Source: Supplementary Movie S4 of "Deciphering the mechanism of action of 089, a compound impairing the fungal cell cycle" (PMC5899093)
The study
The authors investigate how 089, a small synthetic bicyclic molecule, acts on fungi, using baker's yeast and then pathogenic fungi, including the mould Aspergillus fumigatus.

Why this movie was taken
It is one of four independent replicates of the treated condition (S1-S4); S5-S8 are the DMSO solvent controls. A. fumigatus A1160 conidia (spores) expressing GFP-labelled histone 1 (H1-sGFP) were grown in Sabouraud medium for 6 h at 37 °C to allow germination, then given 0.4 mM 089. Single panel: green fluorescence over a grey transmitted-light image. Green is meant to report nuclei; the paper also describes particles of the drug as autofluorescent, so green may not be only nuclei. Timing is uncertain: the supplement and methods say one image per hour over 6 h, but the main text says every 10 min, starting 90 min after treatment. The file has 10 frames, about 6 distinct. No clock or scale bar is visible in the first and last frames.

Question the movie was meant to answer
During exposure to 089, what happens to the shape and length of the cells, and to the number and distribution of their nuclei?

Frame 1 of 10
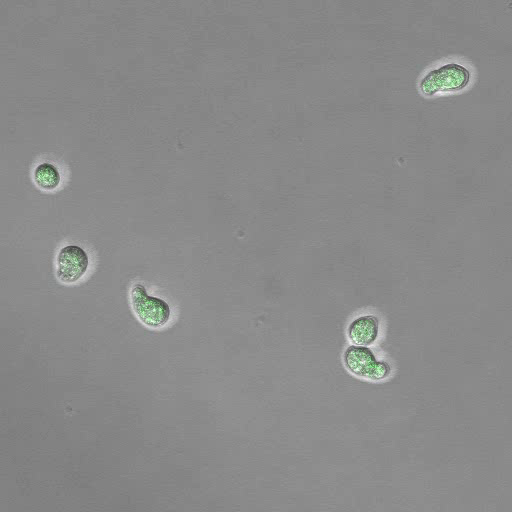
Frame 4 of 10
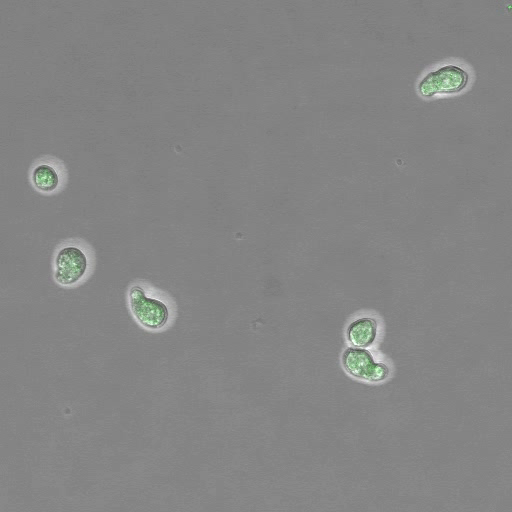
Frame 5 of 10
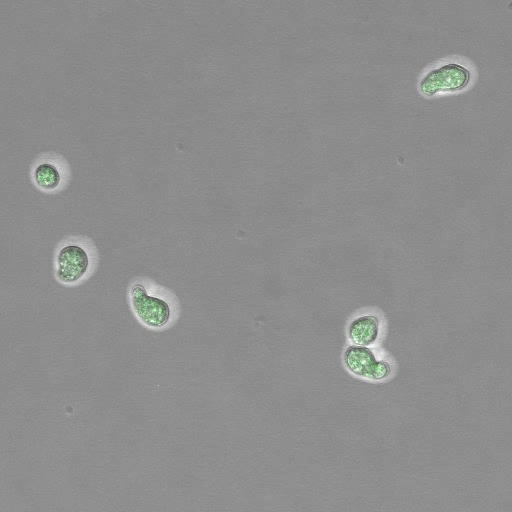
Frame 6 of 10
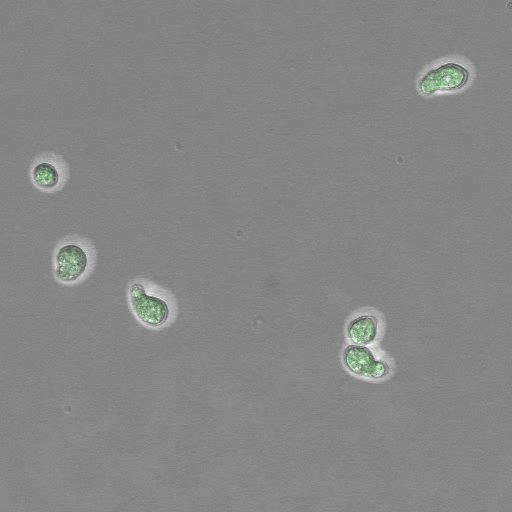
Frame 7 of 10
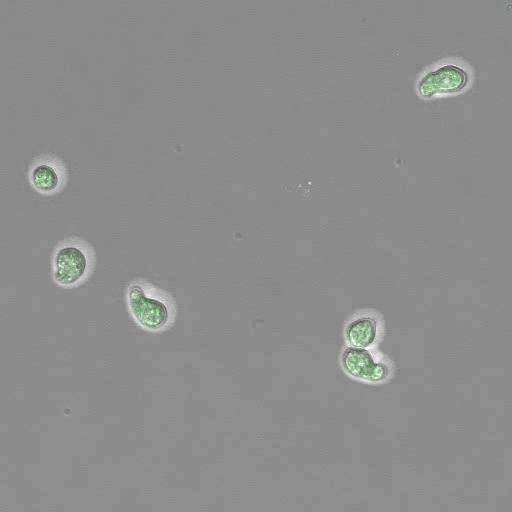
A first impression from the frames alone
The nuclear H1-sGFP pattern is missing from the first frame and does not return. Frames: fluorescence is grainy and fills the cells, with no countable nuclei. Earlier notes report sharp nuclei in DMSO controls from their first frame. Knowledge: histone H1 normally marks compact chromatin. Inference: H1 may have left chromatin, nuclei may have lost integrity, the GFP may be quenched or degraded, or drug or cell autofluorescence may mask it. These have different meanings, and the movie cannot separate them.

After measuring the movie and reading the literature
Drug-treated mould cells show no distinct glowing nuclei
In mould cells given compound 089 the green nuclear marker does not show as separate nuclei but as a grainy glow filling the cell, and because the paper also reports glowing drug inside treated cells, the movie cannot tell whether the marker moved, was lost or is hidden.

The deciding tests are missing: no GFP-free strain with 089, no spectra, no DNA stain, no raw gain. The cause of the green pattern therefore cannot be settled from these files.

What is seen is sound. Histone H1-sGFP should mark each nucleus as a compact disc, and in 2 of 2 DMSO movies it does from frame 1. In S4, 6 of 6 cells are instead filled with grainy green and no discs appear. The 3 other treated movies look alike. A test for isolated nucleus-like peaks found 12 of 189 in S4, 21 of 234 in S2 and 0 of 273 in S3, against 409 of 783 in DMSO; DMSO degraded to about one photon per pixel still passed. Discs added to S4 at twice the local haze were found; at an equal level they were mostly missed. So strongly contrasted nuclei are excluded, faint ones are not.

A second measure is weaker. Variation of green in spore bodies separated treated from DMSO in my first run, but those treated circles were snapped to bright spots. Without snapping, frame 1 separates only narrowly (0.06-0.29 against 0.31-0.66 at 8 px) and other radii overlap. In S1, green also partly follows the transmitted image.

What is the green? The paper says 089 is autofluorescent and lies in the cytoplasm after washing, and Fig. 4c shows cells with the same grainy glow. Three crops there resemble S4 cells, and one resembles S2's central pair. This match is by eye and unproven. Fig. 4e uses S2's field for nuclei that did not divide. If the match holds, one signal has served as both drug and nuclei.

I favour drug or cell fluorescence over dim or lost H1-GFP (about 0.55). Haze alone is not enough: nuclei as bright as the controls' should show through unless gain differed. Release of H1 or nuclear breakdown remains possible (about 0.2), but no transition was filmed, and the paper's own 48 h score at this dose is inhibition, not death.

Olorofim stops mitosis in A. fumigatus while H1-GFP nuclei stay visible, so arrest need not erase the pattern. Loss of H2A:mRFP is an established death marker in conidia. Neither identifies this green.

The appearance is visible in Fig. 4e and a competing explanation is in the paper's text. What remains is a caution, limited to the four treated movies: they do not show countable nuclei, so they support neither undivided nuclei nor displaced histone.

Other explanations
1. H1 released from chromatin, or nuclei broken down, and diffuse (about 0.2). For: green fills cells and tubes; no elongation. Against: no transition is seen; no marker separates it from drug green; the nearest precedent is loss of the reporter, not filling of the cytoplasm.
2. H1-GFP degraded or quenched with only stretched background left (about 0.15). For: grainy, dim. Against: no raw intensities.
3. Ordinary nuclei hidden by focus, noise, compression or display (about 0.1). Against: DMSO movies of the same size resolve nuclei and still do when degraded; repeats in four treated movies. For: unknown gain, and discs at +1x the haze were mostly missed.
4. Many tiny nuclear fragments: unsupported; fine grain is mostly unstable.

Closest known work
Nearest: PMC5899093 (source, opened): same appearance shown, and cytoplasmic fluorescent 089 reported; differs by calling the green nuclei in the movies. Left as new: only the caution that discrete nuclei are not detectable in the treated movies, so 'nuclei did not divide' is not readable from them.
PMC7345704 (opened, passages): A. fumigatus H1-GFP under olorofim; mitosis stops but nuclei stay visible. Other drug, hyphae.
PMC10871163 (opened, passages): loss of H2A:mRFP marks death of A. fumigatus conidia under H2O2. Other reporter and stress; loss, not cytoplasmic glow.
PMC6095493 (opened, passages): histone H1 exchanges between nuclei in A. nidulans; no drug.
PMC9357077 (opened, passages): antifungals raise ROS/NO dye signals in A. fumigatus; dye-based.
PMC11539212 (abstract only): antifungals and fluorescent organelles in A. fumigatus.

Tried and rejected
Whole-mask concentration index: halo contaminates it, and S4/S2 (0.54-0.69) overlap DMSO (0.56-0.77). First ROI run: wrong coordinates, discarded. Snapped ROIs: biased towards the finding; my earlier claim of clean separation is withdrawn after the unsnapped rerun, which separates frame 1 only narrowly at 8 px and overlaps at 6 and 12 px. Averaging registered frames: coarse patches and a bright neck, no clear discs. Absolute intensity comparison: scaling unknown. Green as a copy of the grey image: not so in S4 at fine scale (-0.09 to 0.17) or nuclear scale (0.06-0.22), but S1 correlates 0.26-0.72 at nuclear scale, so S1 green may be partly optical or display-related.

